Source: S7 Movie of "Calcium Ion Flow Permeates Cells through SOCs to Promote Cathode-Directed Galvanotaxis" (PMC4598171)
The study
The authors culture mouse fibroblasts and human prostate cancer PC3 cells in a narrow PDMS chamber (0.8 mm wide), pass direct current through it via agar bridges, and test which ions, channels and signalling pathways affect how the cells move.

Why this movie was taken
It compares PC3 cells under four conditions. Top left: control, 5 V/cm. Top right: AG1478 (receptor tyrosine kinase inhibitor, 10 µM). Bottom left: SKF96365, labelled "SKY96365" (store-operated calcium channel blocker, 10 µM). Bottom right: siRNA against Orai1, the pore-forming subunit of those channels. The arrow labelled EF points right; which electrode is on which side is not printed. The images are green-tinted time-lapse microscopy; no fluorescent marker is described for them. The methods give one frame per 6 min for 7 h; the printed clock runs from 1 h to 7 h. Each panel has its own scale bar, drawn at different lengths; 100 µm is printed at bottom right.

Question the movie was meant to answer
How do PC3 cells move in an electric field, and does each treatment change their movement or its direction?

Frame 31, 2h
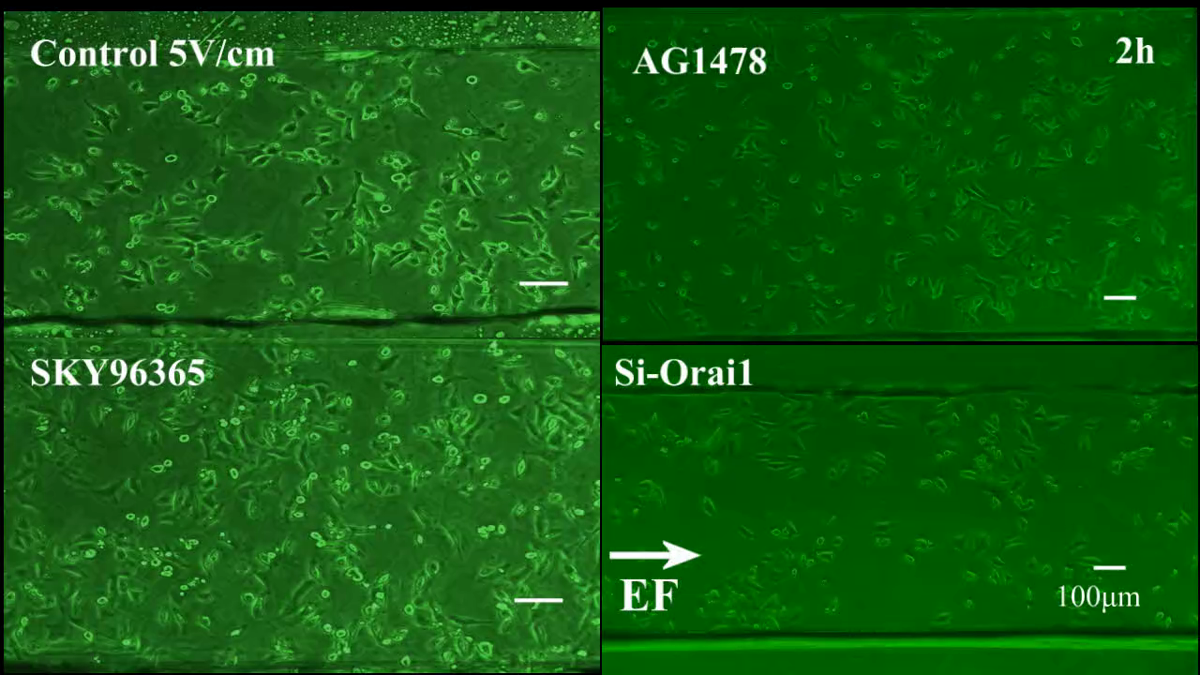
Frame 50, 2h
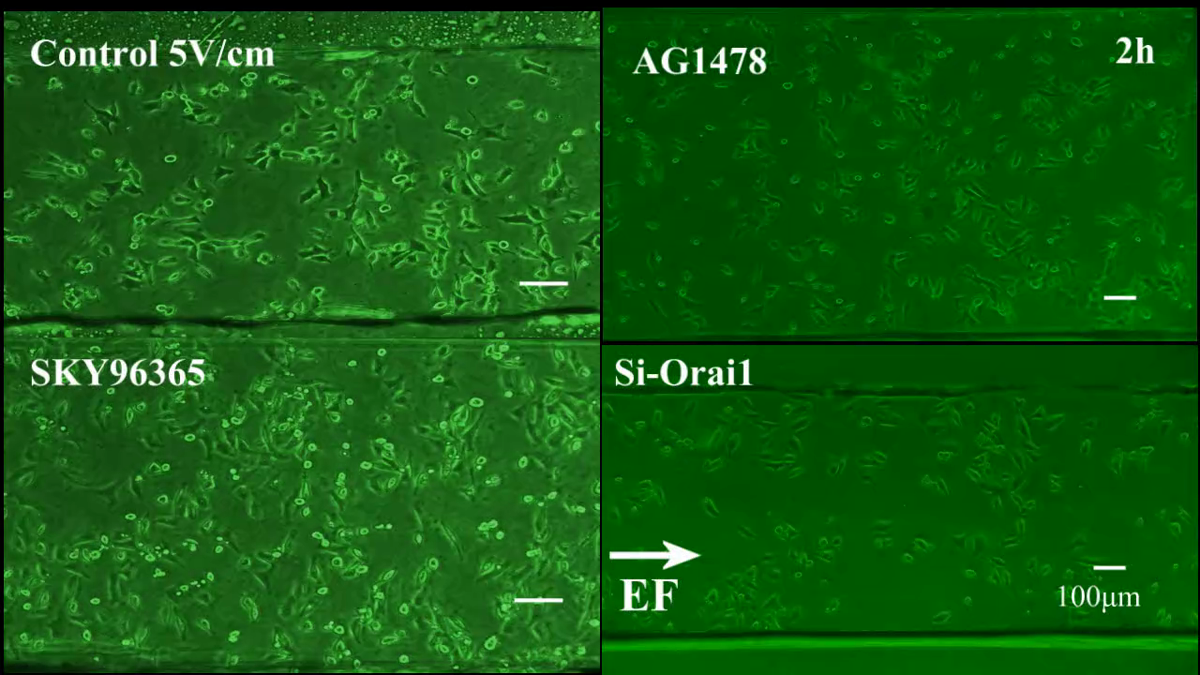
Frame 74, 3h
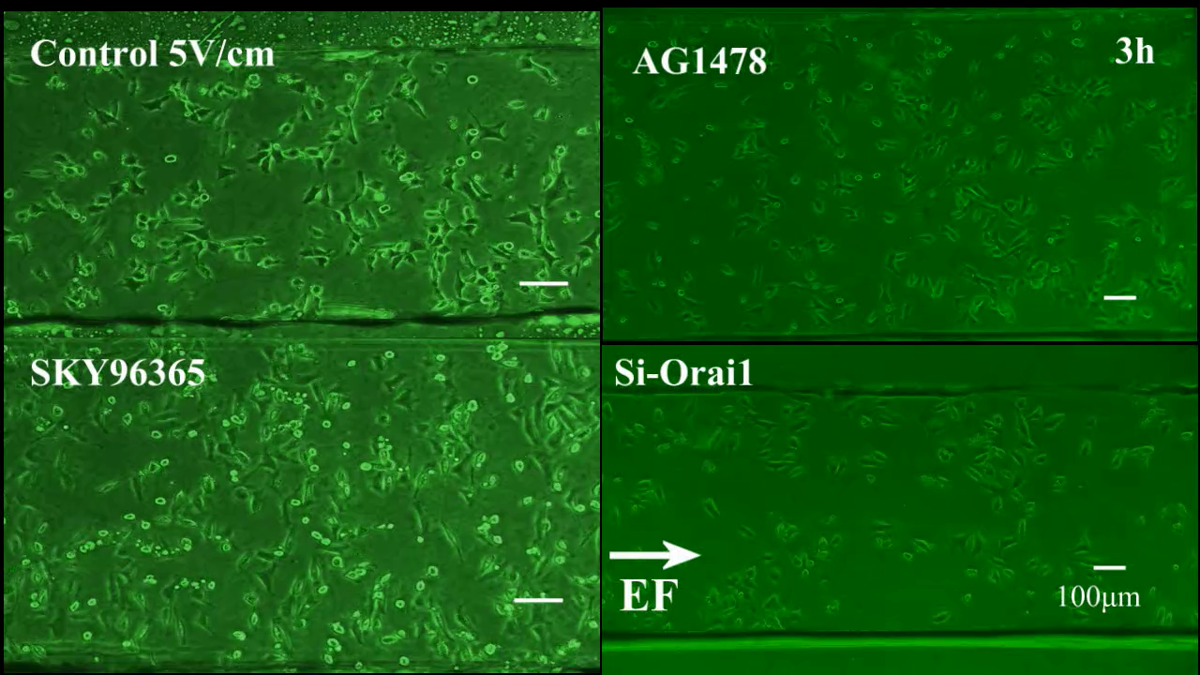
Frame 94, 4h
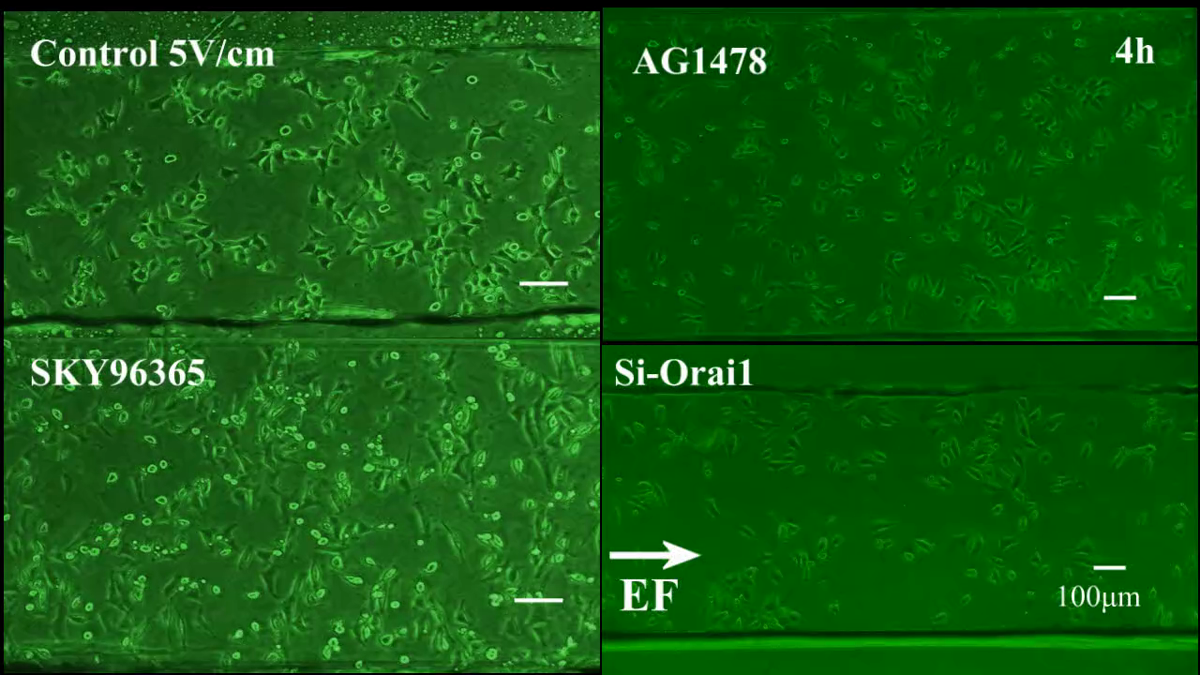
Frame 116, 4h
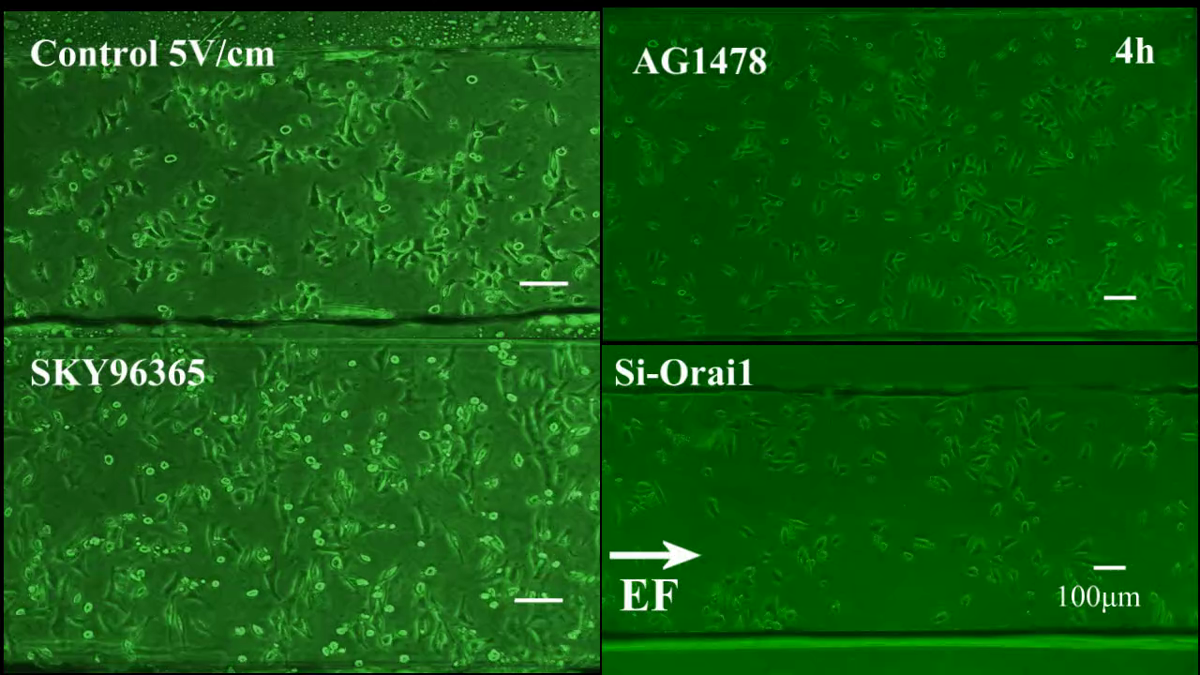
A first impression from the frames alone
Turning across the field survives when steering along it is lost. Seen and measured in the notes: under SKF96365 about 70% of cell edges came to lie within 30° of the cross-field axis by frame 94, as strongly as in the control at its peak. From the second hour to the end, points moving more than 15 µm along the field split evenly (14 toward the arrowhead, 12 away), against 57 to 2 in the control. Path speed was similar (about 10 against 11 µm per hour), so the cells were not simply immobile. Perpendicular alignment has no front or back, whereas migration needs a choice between two ends of the field. Inference: sensing the field's axis and sensing its sign may use separate routes, with only the second needing the drug-sensitive channels. The background asks only about movement and direction, so this second readout is extra information.

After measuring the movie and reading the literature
Drugged cells turn across field but lose direction
In one movie, prostate cancer cells given a calcium-channel blocker still came to lie across an electric field while travelling little toward either end, which the source paper already says of fibroblasts but not of these cells.

What cannot be tested comes first: no panel has SKF96365 with the field off, reversed or alternating, and there is one movie per condition. So the alignment is seen, but its cause and the idea of two sensing routes are inferred.

PC3 control cells move toward the arrowhead and come to lie across the field. The first reader said SKF96365 removes the first and spares the second. Mostly, yes. After correcting unequal panel stretch, the share of edges near the cross-field axis rises under SKF from 0.24 to 0.59 by frame 94 and 0.66 by frame 136. Counted as cell-scale patches, it rises from 10 of 43 to 43 of 70. The stronger wording, as strongly as the control at its peak, is not secure. It holds with round cells masked at pixel scale, but patches give 46 of 75 against 75 of 94 at frame 136, and unmasked pixels also put SKF lower.

Control points moving over 15 µm split 48 to 1 toward the arrowhead (of 76); SKF points split 22 to 12 (of 95, p=0.12), less even than the first reader's 14 to 12. The 32 SKF points aligned at the end drift 0.0±2.3 µm, against +22.9±3.2 in 37 control points. But 49 SKF points of low coherence lean 15 to 7 toward the arrowhead, and only 5 of 11 oblique SKF points were themselves seen to end aligned. Flat SKF points also travel less, 24 against 33 µm.

In fibroblasts, all 8 panels with calcium treatments end strongly aligned, including the 5 whose migration the paper shows reduced. There SKF lowers direction only partly, cosine about 0.56; gadolinium is the clear case, about 0.19. Aligned fibroblast points hardly move under SKF, Gd, La or Ni while BAPTA and untreated ones do, though that tracking is biased to zero for slow cells.

The authors reported this for fibroblasts: with channels blocked the cells still lie perpendicular, independent of calcium flow. They do not say it of PC3, and Fig 7 plots only speed and direction. Two independent pathways were also proposed for 3T3 cells (PMC3608730), while osteoblast work makes elongation calcium-dependent (PMC2702840). What remains new is one PC3 movie with numbers.

One sensor, partly blocked, with a lower threshold for turning would look the same, and the residual lean toward the arrowhead slightly favours it. Separate routes are possible, not shown.

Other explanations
1. One sensor, partial block; turning needs less signal than steering. For: residual lean 22 against 12, 15 against 7 in low-coherence points, paper SKF vector speed about 0.65 µm/h and cosine about 0.2, SKF fibroblast cosine about 0.56, alignment below control peak at cell scale. Against: aligned points 7 against 8. About 40%.
2. Weak motility rather than lost sign: the paper's SKF net speed is about 3 µm/h, as with no field and under half of control; flat points travel 24 against 33 µm. Against: overall path is near control and direction is near-random (cosine 0.09). About 20% as main cause.
3. Alignment from crowding without the field: no field-off SKF panel. Against: channel walls run along the field, so wall guidance would give the other axis; alignment rises with time. About 7%.
4. Image artefact: vertical squash hides alignment, and the rise holds in all 3 stretches and 6 of 6 masks and thresholds. Focus drifts in this panel and the mask changes the final level. Under 5% for the rise itself.
5. Off-target drug action: bears on naming the channel only. Orai1 knockdown is about one third.

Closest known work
Nearest: PMC4598171 (source, opened): same dissociation and much the same inference, in fibroblasts; new here is only the PC3 case and the numbers. PMC3608730 (opened): 3T3 cells lie perpendicular and go to the cathode, 'at least two independent signaling pathways' proposed; channels that prevent turning leave galvanotaxis, the converse uncoupling; no calcium block in passages read. PMC2702840 (opened): osteoblasts and SaOS-2 turn perpendicular; directed migration, elongation and protrusion reported as calcium-dependent, pointing the other way for shape. PMC12193095 (opened): theory that perpendicular cells sense better. PMC6920109 (opened): store-operated channels and osteoblast speed; no orientation passage found. Onuma & Hui 1988 and Brown & Loew 1994: not opened, titles seen in a reference list, opposed on calcium dependence; not found by search.

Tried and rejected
First orientation pass included walls, labels and round cells and was wall-dominated in the right-hand panels; replaced. 'As strong as the control peak': dropped after cell-scale and unmasked counts. Panel squash as cause of alignment: rejected. Aligned subset drifting: not seen (7 against 8 of 32 beyond 8 µm). Stage drift as cause of control drift: too small. Fibroblast tracks: kept as rough only, because of whole-pixel rounding. Eight searches found no PC3 report of it.

